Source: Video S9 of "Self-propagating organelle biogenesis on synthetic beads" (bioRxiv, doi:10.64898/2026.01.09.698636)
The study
The authors inject 1 µm magnetic beads coated with anti-GFP nanobody into living early, syncytial Drosophila embryos. The beads capture a chosen GFP-tagged centrosome assembly protein from the cytoplasm. A magnet pulls them to the embryo cortex, where they can be filmed alongside the embryo's own centrosomes, and the authors test what the beads then do.

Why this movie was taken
It follows one bead (black asterisk) in an embryo expressing Sas-6-GFP and Ana2-GFP (both green; on beads and at centrosomes) and Jupiter-mCherry (magenta, microtubules), to compare bead and centrosome behaviour. White arrowheads are not explained for this movie; in related movies they mark the embryo's own centrosomes. Single panel, spinning-disk confocal, probably maximum projections of z-stacks. The clock (min:s) runs from -15:00 to 03:30, about 30 s per frame (inferred from the frame count); zero is a moment chosen by the authors, about 25-35 min after injection in a related movie (not certain here). Scale bar 5 µm.

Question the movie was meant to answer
How do the marked bead and the microtubules around it behave over time, compared with the embryo's own centrosomes?

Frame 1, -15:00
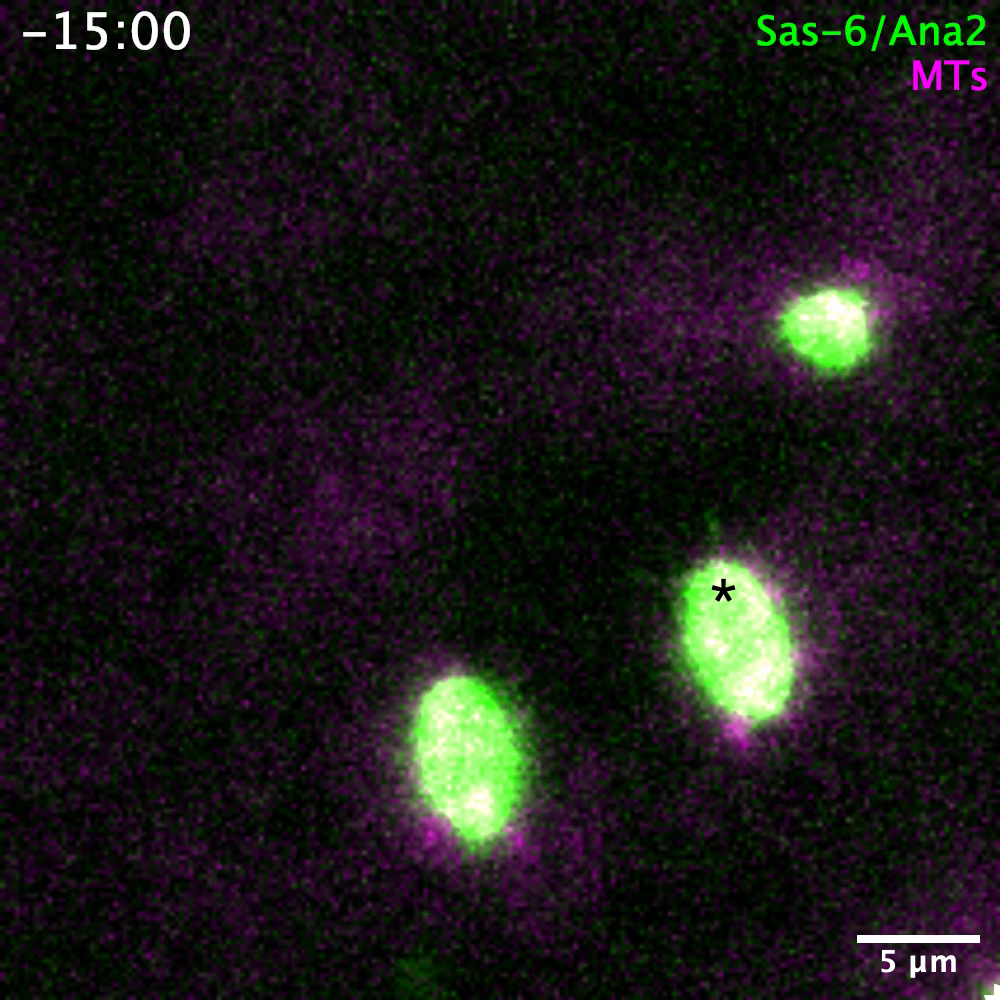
The early *Drosophila* embryo is a syncytium: its nuclei share one cytoplasm and divide in rapid, near-synchronous cycles, each served by centrosomes. Sas-6 and Ana2 (the STIL homologue) normally build the centriole's cartwheel. Mature centrioles then recruit Spd-2, Polo and Cnn, whose pericentriolar scaffold concentrates γ-tubulin and organises microtubules. The experiment asks how much of this behaviour follows when the two cartwheel proteins are simply concentrated on a bead, outside a normal centriole.

The marked bead has already captured abundant Sas-6-GFP and Ana2-GFP. Its signal spans about 7 by 4.5 µm, far more than one 1 µm bead, so it may include protein assembled beyond the bead surface, several beads, or glare from very bright GFP. Two similar bodies nearby are probably also bead-associated.

Microtubule organisation is weak for now. Jupiter shows a thin, uneven rim and small foci at one end of the marked body and beside its neighbour, but no radial aster or spindle, so these foci may be local nucleation or captured microtubules. Jupiter signal within the bodies could partly be bleed-through. Elsewhere Jupiter is diffuse, and no endogenous centrosome is clearly identifiable, so neither the cell-cycle stage nor a bead–centrosome comparison can be read yet.

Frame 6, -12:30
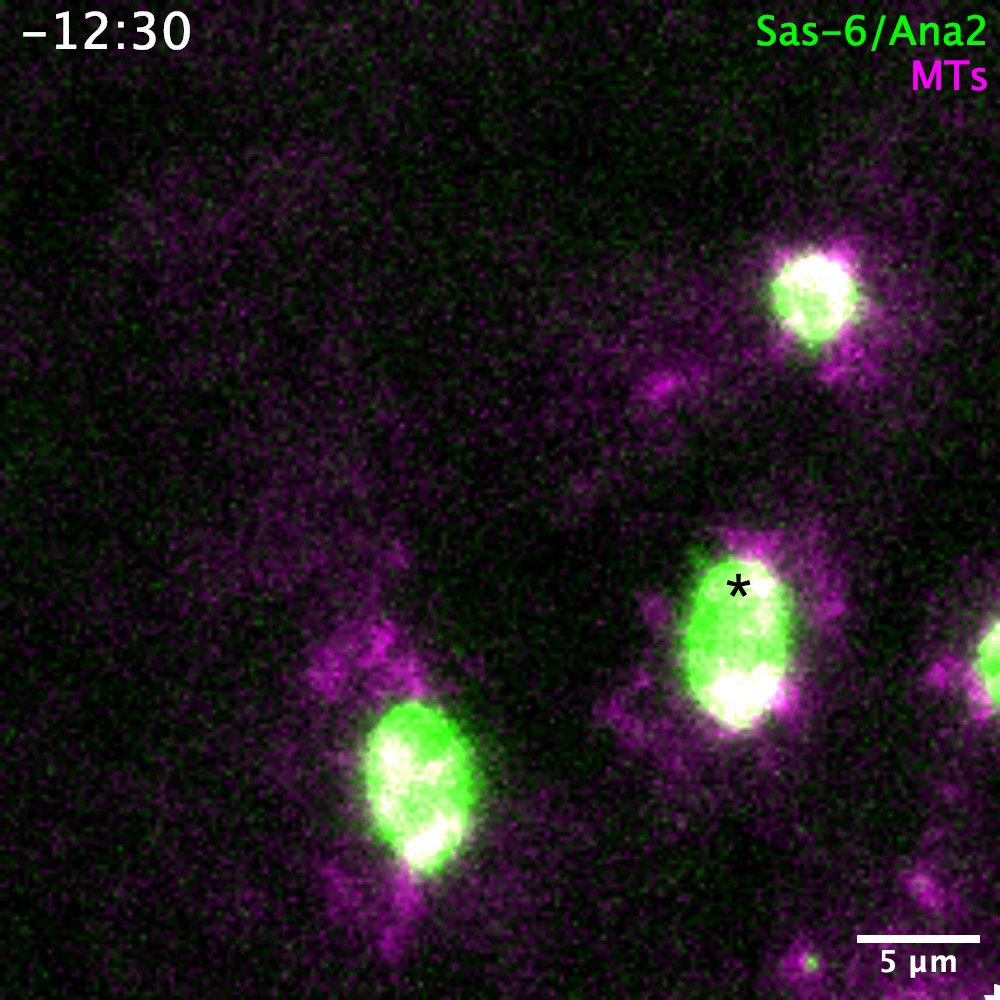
The beads' surroundings are becoming microtubule-rich. Until about -14:00 Jupiter barely changed; by -13:30 compact foci sat beside the marked body and its neighbour, and over the next minute these became larger, irregular clouds at several sites around them. No body forms a symmetric aster. The Sas-6/Ana2 bodies keep roughly the same size while Jupiter overlapping the marked body's end rises, so bleed-through alone no longer explains that signal.

Several bodies change together, which suggests a shared trigger, probably the embryo's cell-cycle kinases raising scaffold assembly and γ-tubulin activity as mitosis nears. Movement of the cortex into focus could contribute, since another body has also entered the field. The patchiness suggests nucleation from discrete sites, perhaps scaffold fragments or centriole-like structures; one focus now lies several micrometres from the smaller body, its origin unclear.

A small Sas-6/Ana2 dot within a Jupiter cloud, away from the beads, is the first plausible endogenous centrosome.

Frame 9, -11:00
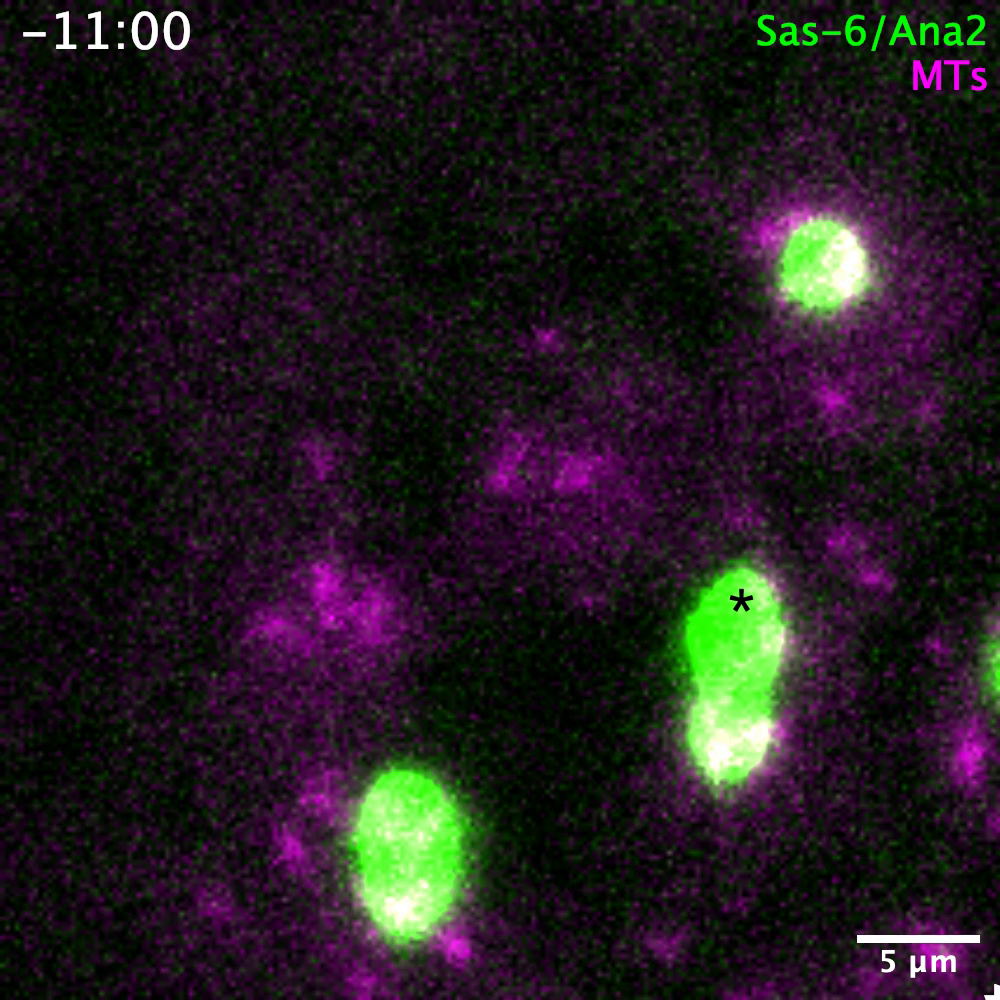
The microtubule foci are separating from the bead bodies: by -12:00 the single cloud beside the marked body's neighbour has become a cluster of foci about 2.5 µm from it, and the gap widens to about 6 µm by -11:00. Others lie between the marked and round bodies, while Jupiter hugging the marked body has thinned. These foci show no detectable Sas-6/Ana2, so they are either shed scaffold fragments, free microtubule clusters or new centriole-like structures too faint to detect. No spindle is visible here, so the cell-cycle stage cannot yet be read; nuclei may still lie deeper in the embryo.

The marked body changes abruptly in the last 30 s, lengthening from about 7.5 to 9.5 µm and gaining a waist. The smaller lobe roughly matches the round body and the marked lobe is larger, favouring adherent, protein-coated beads pulled apart or rotated into view over growth or division. The neighbour shifts about 2 µm away from the marked lobe in the same interval, but many foci shift the same way by roughly 1 µm, so much of this is the view staying with that lobe as it moves. What pulls the lobes apart is unclear; microtubule pushing or cytoplasmic flow could. The candidate endogenous centrosome has left view.

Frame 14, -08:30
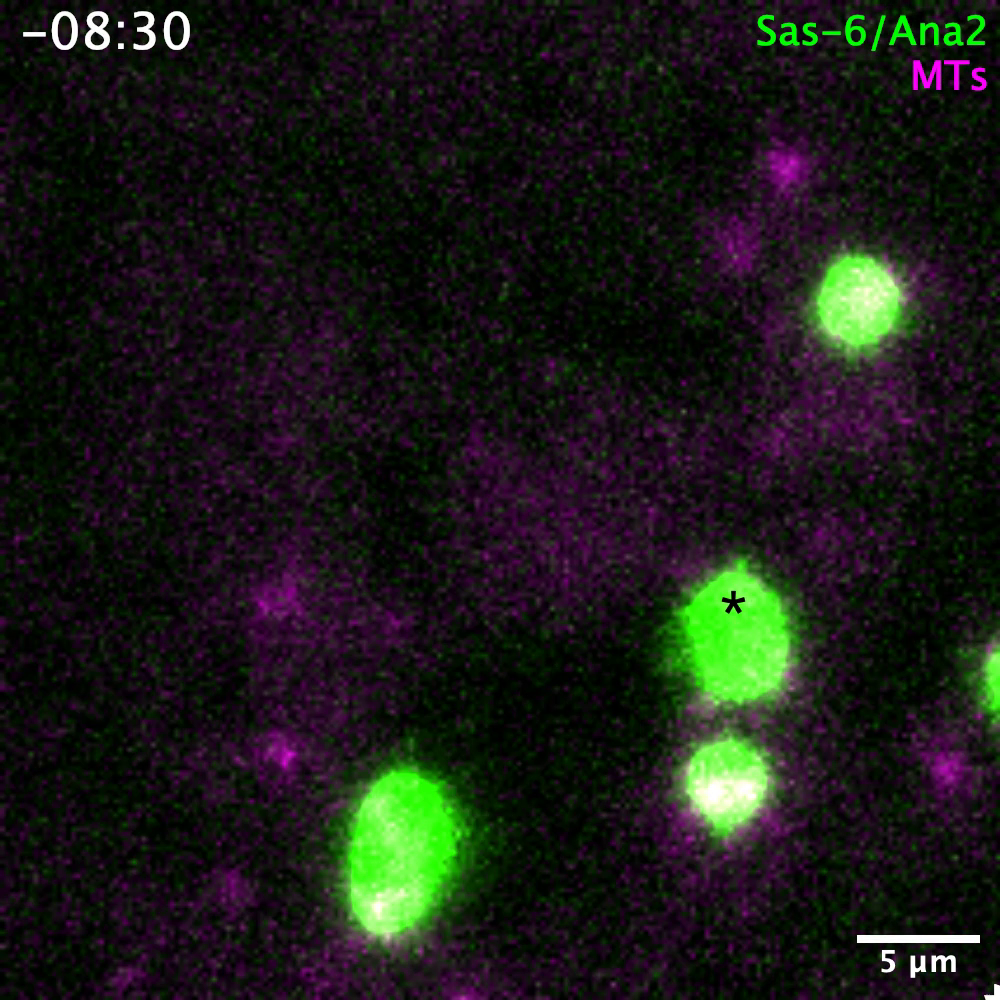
The marked body now parts into two separate bodies. Its lobes are resolved by about -10:00 and a clear dim gap lies between them by -08:30. Their centres move from roughly 3.5 to over 5 µm apart in the first minute, then drift only slightly, to about 6 µm. Both lobes keep their size and Sas-6/Ana2 signal, supporting joined, protein-coated beads pulled apart over new protein growth, though the movie cannot exclude that assembled material split. Most of the Jupiter leaves with the smaller body, so the two differ in microtubule association. No spindle forms between them, leaving the force unexplained.

Microtubule organisation is meanwhile falling everywhere at once. The Jupiter cap on the round body resolves into two foci that move away from it, leaving a gap of several micrometres, and visible detachment supports shedding; most other foci fade to haze, and Jupiter outside the beads drops to its lowest since the rise began. A shared cell-cycle signal is likely. In normal fly embryos centrosomal microtubules drop sharply at nuclear envelope breakdown (PMC10898259), and in a related movie bead foci dim while the first nearby spindles are up, so the embryo is probably in mitosis, with its nuclei out of view. Focus loss could contribute, and no endogenous centrosome is visible to confirm the stage.

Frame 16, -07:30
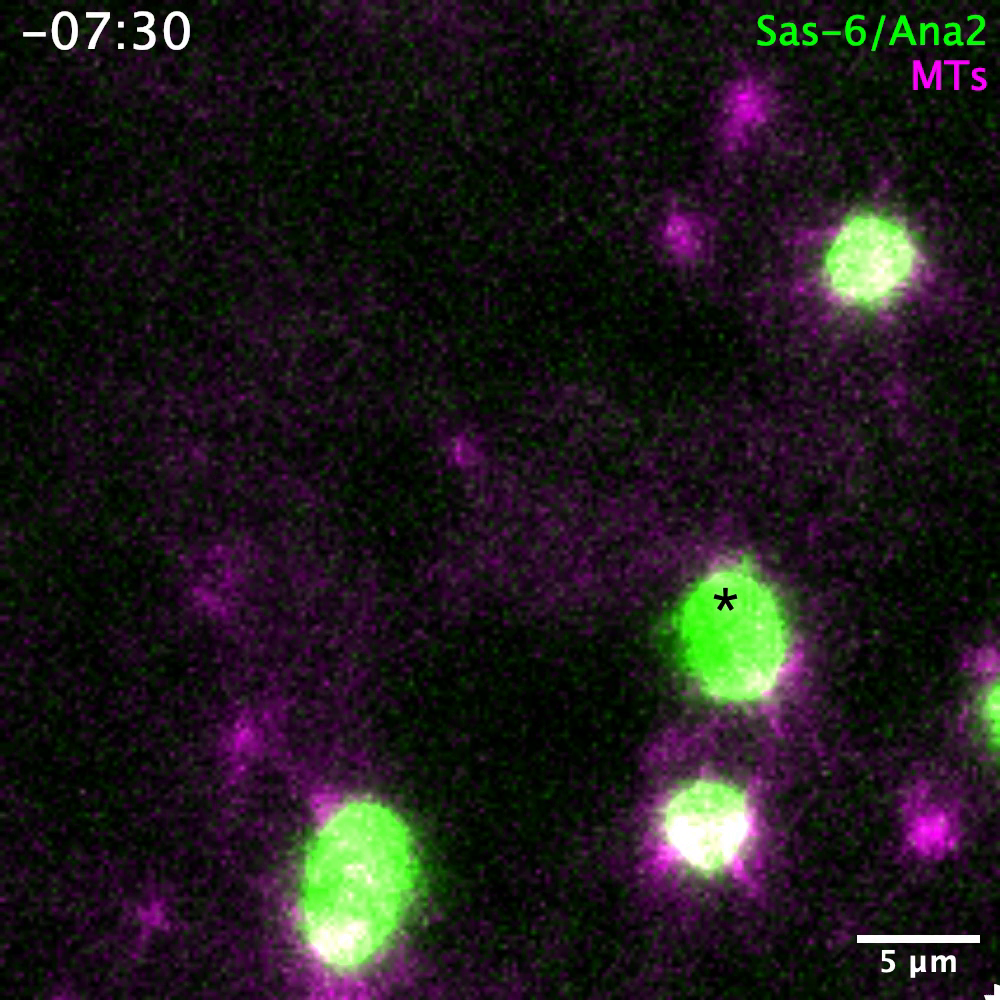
Microtubule organisation is rising again, at the beads and at the detached foci together. By -08:00 Jupiter brightens on the smaller body that left the marked one, and by -07:30 it forms an uneven halo with short projections, the nearest to an aster so far. The marked body gains only a thin rim on one side. The two foci that left the round body, and another isolated one, brighten too, still without detectable Sas-6/Ana2.

This recovery weakens my earlier idea that the foci are merely dispersing scaffold debris: they retain organising ability. Centriole-like structures too faint to see beside the beads are now more plausible, though unproven. A shared fall and rise suggests a cytoplasmic cell-cycle signal, probably exit from mitosis, since in a related movie bead foci recover as the nearby spindles disassemble; refocusing could contribute.

Mostly in the last 30 s, bodies and foci spread apart. The smaller body's centre goes from about 6 to nearly 8 µm from the marked body, and the elongated body moves about 2 µm farther from it. Aster repulsion or cytoplasmic flow could drive this.

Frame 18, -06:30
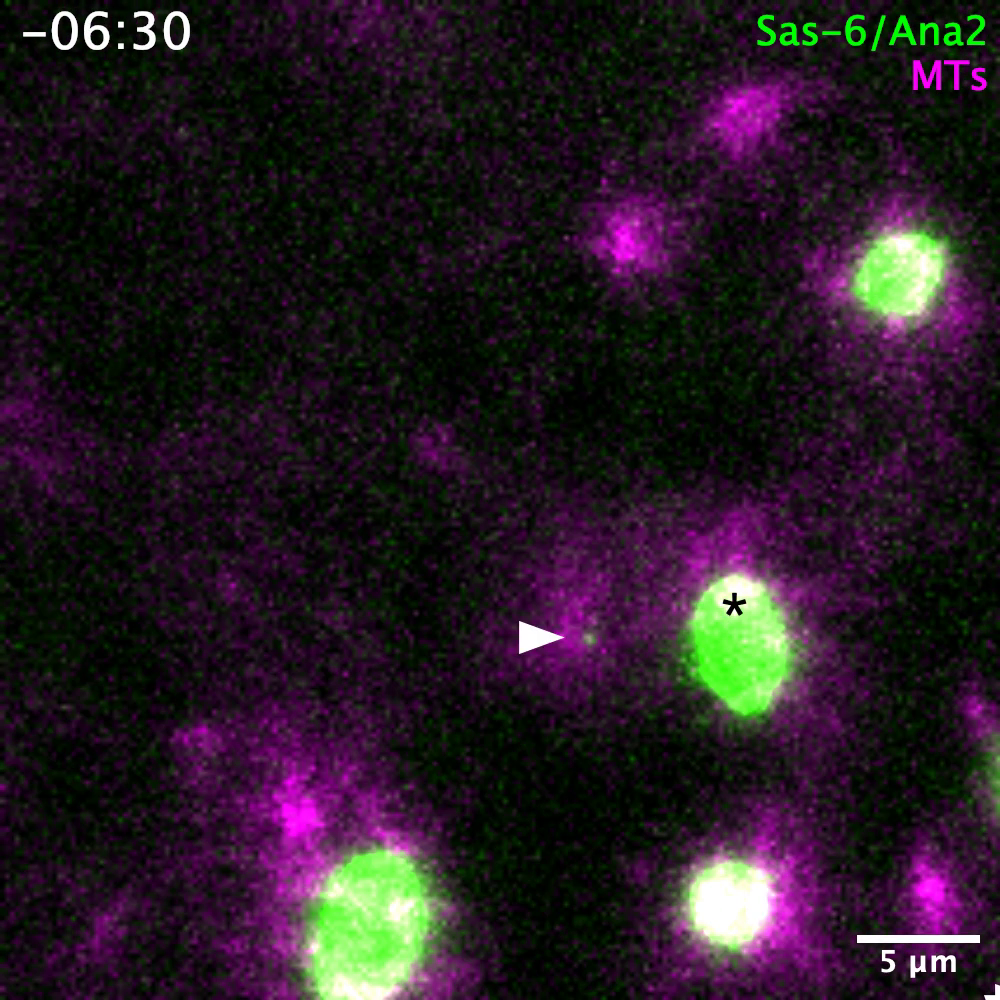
The marked body now organises microtubules mainly from one pole. By -07:00 a Jupiter cap appears opposite its earlier thin rim, and by -06:30 it extends outward as a diffuse plume. The body, still larger than the single round one, may have rotated, or nucleating material may have become active or concentrated there. The rise is shared: Jupiter broadens around the detached foci and brightens beside the elongated body, which fits a cytoplasm-wide increase in nucleation, though no spindle or nucleus stages the cycle.

The arrowhead picks out a tiny Sas-6/Ana2 dot in a broad, weak Jupiter haze, about 4 µm from the marked body's edge. It is probably an endogenous centrosome. It is undetectable at -07:00, so it may have just come into focus. The brighter foci show no such dot, which slightly weakens my suggestion of hidden centrioles there.

Separation continues: the smaller body moves to about 10.5 µm from the marked body, while one focus and the round body move apart, from about 8 to 11 µm. Aster repulsion or flow remains possible.

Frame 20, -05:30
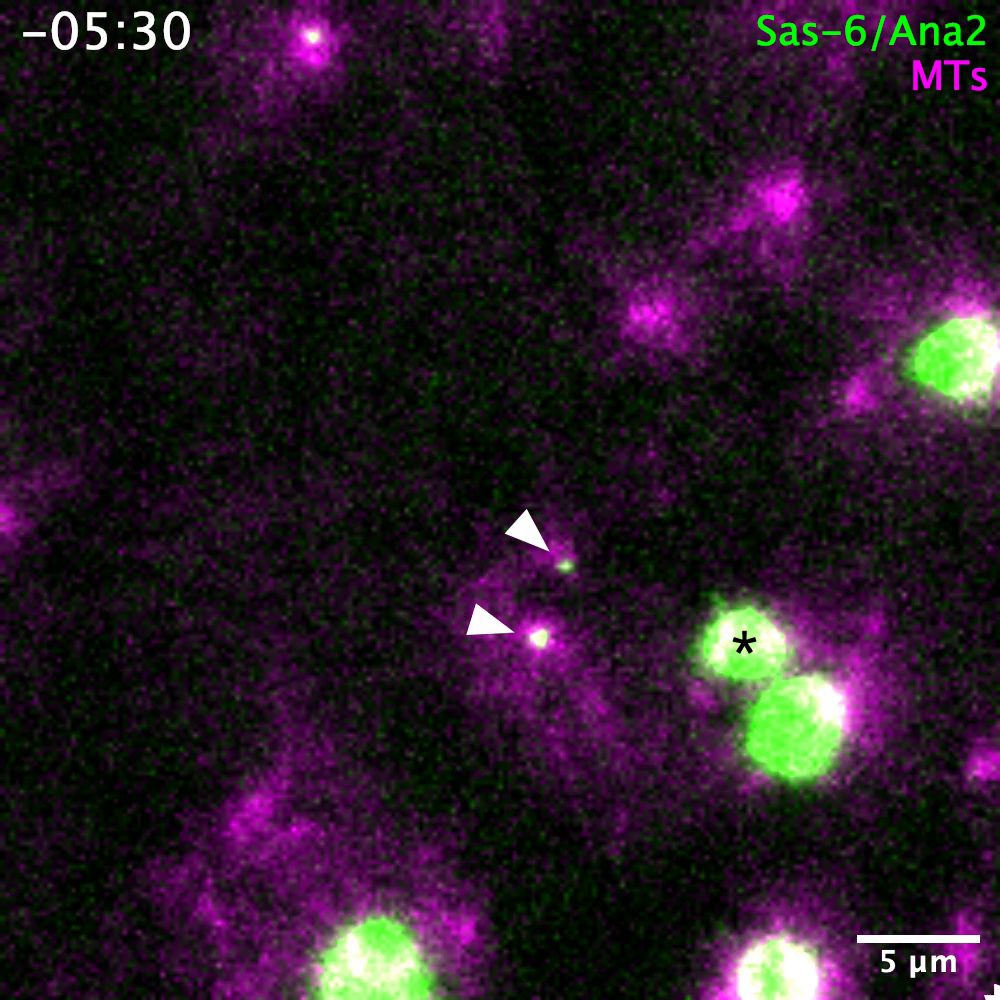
A probable pair of endogenous centrosomes is now separating. Two Sas-6/Ana2 dots are resolved by -06:00, about 2 µm apart, and reach about 3 µm by -05:30. The brighter one concentrates Jupiter in a compact focus, while its partner holds little. In normal fly embryos, centrosome separation marks the start of S phase (PMC10898259), which suggests a stage, though the second dot may simply have come into focus.

The marked body parts again: a waist at -06:00 leaves two barely touching bodies at -05:30, their centres about 4 µm apart. Adherent beads still explain this better than growth. Jupiter is strongest on the partner's outer side, and the marked bead's plume has gone. Similar timing suggests shared forces, not centriole-like duplication.

The round body also sheds a small Jupiter focus, still without a clear Sas-6/Ana2 dot. The rest of the field shifts by about 3 µm in the last 30 s, as the view moves to follow the marked lobe, so this is not evidence of flow; separations are measured between neighbours.

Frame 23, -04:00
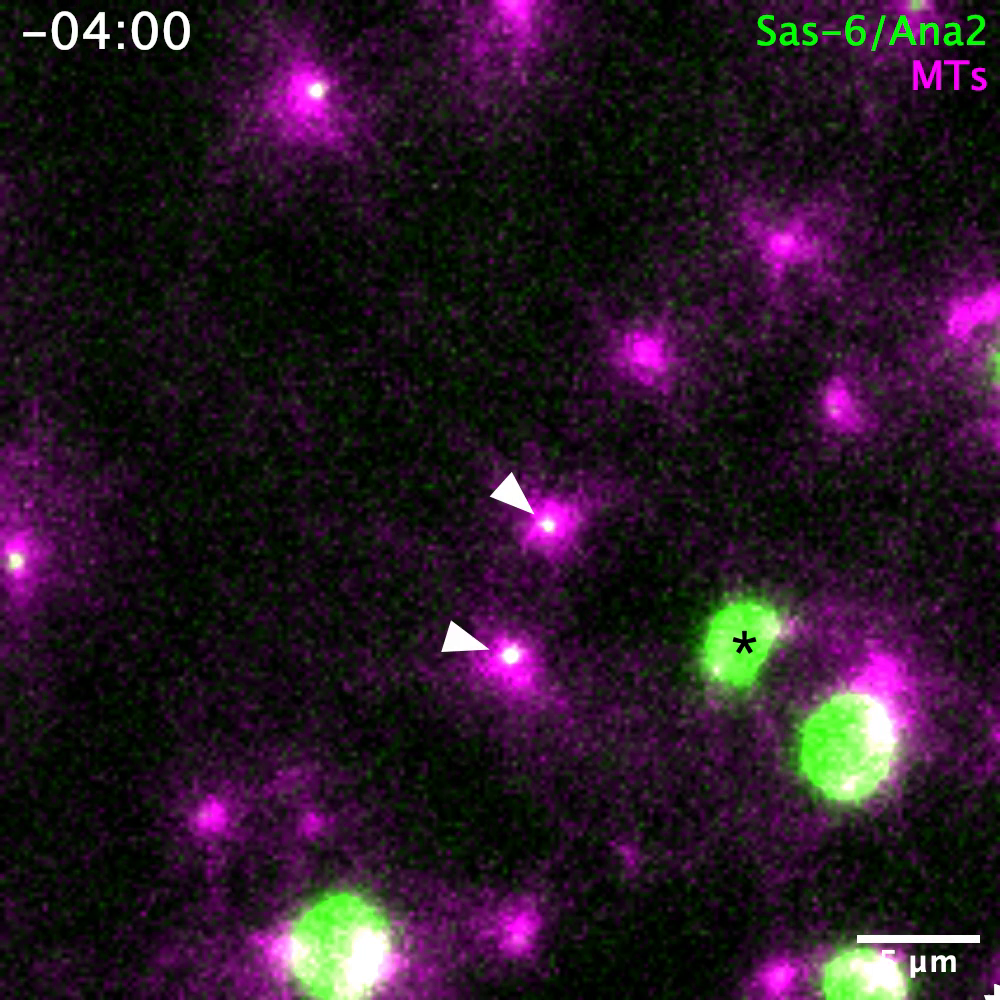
The probable endogenous centrosomes now behave as a separating pair, each organising its own microtubules. Their Sas-6/Ana2 dots move steadily from about 3 to 5.5 µm apart, while the dot that held little Jupiter gains a compact aster comparable to its partner's. Jupiter also strengthens around another bright dot farther from the beads, so rising nucleation is not confined to this pair, although better focus may add to it.

The marked bead and its partner separate in parallel, from about 4 to 6 µm, opening a clear gap. The partner builds a strong Jupiter cap on one side, whereas the marked bead loses most overlapping signal, keeping only small spots. This unequal, one-sided organisation differs from the centrosomes' asters. The cap is not in the gap, so simple pushing between two asters is not evident; motors, cortical pulling or flow are alternatives.

Several detached foci become more compact and begin to show faint Sas-6/Ana2 dots, far dimmer than the centrosomes': one is the focus just shed by the round body, detectable from -04:30. This turns the balance toward small centriole-like structures that are still gaining cartwheel protein, rather than shed scaffold or microtubules alone.

